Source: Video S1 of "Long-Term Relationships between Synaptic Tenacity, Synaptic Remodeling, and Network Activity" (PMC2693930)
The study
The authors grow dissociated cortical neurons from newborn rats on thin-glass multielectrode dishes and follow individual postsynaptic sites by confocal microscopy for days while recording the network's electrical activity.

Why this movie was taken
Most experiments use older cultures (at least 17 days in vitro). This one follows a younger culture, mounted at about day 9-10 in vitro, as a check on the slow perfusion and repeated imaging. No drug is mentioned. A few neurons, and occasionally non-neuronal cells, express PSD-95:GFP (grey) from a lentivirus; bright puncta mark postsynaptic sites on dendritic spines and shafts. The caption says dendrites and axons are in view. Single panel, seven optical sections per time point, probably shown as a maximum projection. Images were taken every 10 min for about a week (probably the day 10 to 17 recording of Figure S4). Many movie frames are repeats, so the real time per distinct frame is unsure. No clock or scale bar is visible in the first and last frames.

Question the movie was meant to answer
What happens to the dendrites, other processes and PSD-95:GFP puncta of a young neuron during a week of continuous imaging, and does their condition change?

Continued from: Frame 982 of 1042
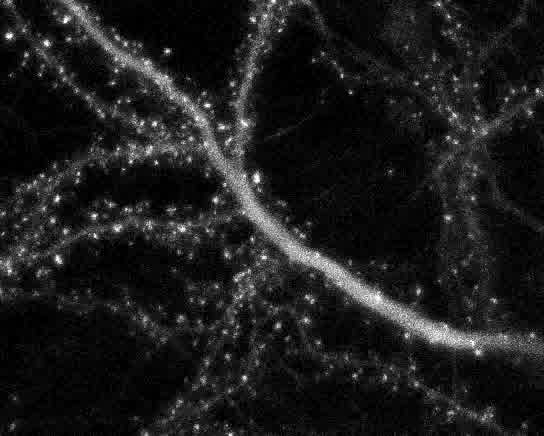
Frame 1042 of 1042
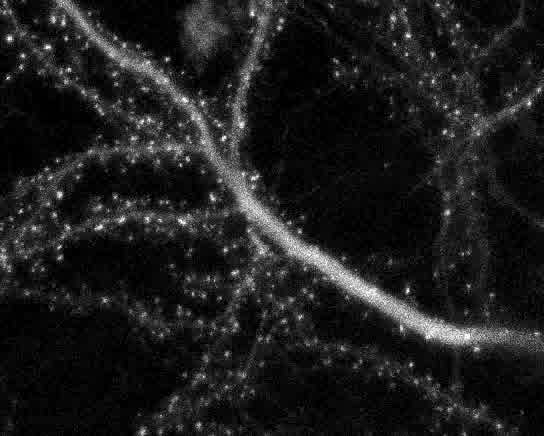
The neuron ends the recording with its main dendrites intact and many more distinct postsynaptic puncta than at the start. This fits continued synapse formation and maturation under prolonged imaging, although overall brightening and field-wide steps hide the true rate of gain.

A large diffuse cell appears abruptly against the upward daughter, which dims beneath it. The cell then lies on the dendrite's other side and lingers there, changing shape, while the dendrite is clear and continuous again. It probably migrated over or under the shaft, masking it or shifting its focus rather than damaging it. A smaller round body near the far-right dendrites comes and goes. A smooth process with a swollen tip briefly crosses the gap, then fades, as a motile cell's protrusion or growth cone might.

The large punctum beside the fork dims and separates into smaller spots, strengthening the case for neighbouring synapses, though scaffold loss may contribute. The punctum under the thick, soma-ward stretch of the trunk loses about half its contrast, so synapses keep remodelling within a lasting arbor.

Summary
PSD-95 scaffold gathers beneath excitatory synapses and exchanges with a dendritic pool, so synapses can change while their dendrite lasts. Times are frame numbers. Images two frames apart always differ, but adjacent ones may repeat; one frame per 10 minutes would give about a week, so hours remain approximate.

At frame 1 the neuron has a slender trunk, smooth daughters and sparse puncta. By frame 133 it has built an arching side branch and withdrawn a short branch below the fork. From about frame 161 it regrows several limbs there, which repeatedly fade and refill. A branch beneath the trunk grows by frame 472, largely disappears by 505 and reappears by 568. The trunk widens gradually.

Detectable puncta roughly double, gradually, between frame 1 and 651, partly because the whole signal brightens. Just before frame 652 they become sharper and denser in one step, across what is probably a recording gap or focus change, and remain dense through frame 1042. Individual sites still brighten, dim, split or shift. Motile, probably non-neuronal, cells roam throughout, while the main dendrites stay continuous.

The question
The movie answers partly. The main dendrites persist, unbeaded, from frame 1 to 1042, so their visible condition does not decline. Fine branches and other processes come and go (frames 133, 202, 472, 505 and 568). Puncta become far more numerous and distinct (compare frames 1, 346, 595 and 772): about 2.7 times as many are detectable at the end, or about 1.5 times when general brightening is discounted. Individual sites change brightness or shape (frames 346, 850 and 1042). This fits growth and synapse maturation under prolonged imaging.

The movie does not show the true rate of synapse gain. The step near frame 652 changes the pattern more than about 100 ordinary frames do, and the one near 919 about as much as 30 to 60 frames, so gaps or new focal planes are likely. It also lacks an unimaged control, presynaptic labels and electrical recordings, so harmlessness and synaptic function are not proven.

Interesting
1. Dendrite regrows where it was lost, below the fork (frames 133–346) and beneath the trunk (505–568). Surviving contacts or local cytoskeleton may mark sites for regrowth. I am moderately sure of the pattern, less so of the cause, since dim remnants could refill. A membrane-filling label with live microtubule and presynaptic markers, plus ablation of single puncta, would test this.

2. The trunk widens by roughly a fifth by frame 346 and by about 70% by frame 850, measured at half its own brightness, while the lower-left dendrite shows no consistent change. The neuron may be investing in the path that serves most branches, perhaps according to their synaptic input or microtubule content. I am fairly sure of the difference, but focus could contribute. A cytoplasmic fill and local activity block would help.

3. Motile cells repeatedly touch or cross dendrites without visible breakage (frames 262–316, 613–625, 857–919 and 1042). One crosses the lower-left dendrite and left daughter within about 12 frames, trailing a thread that could be mistaken for a new branch. They may be microglia or other glia surveying the arbor. I am confident of movement, not identity or effect on synapses. Microglial labelling or depletion, with punctum turnover compared at contacted and uncontacted sites, would test this.

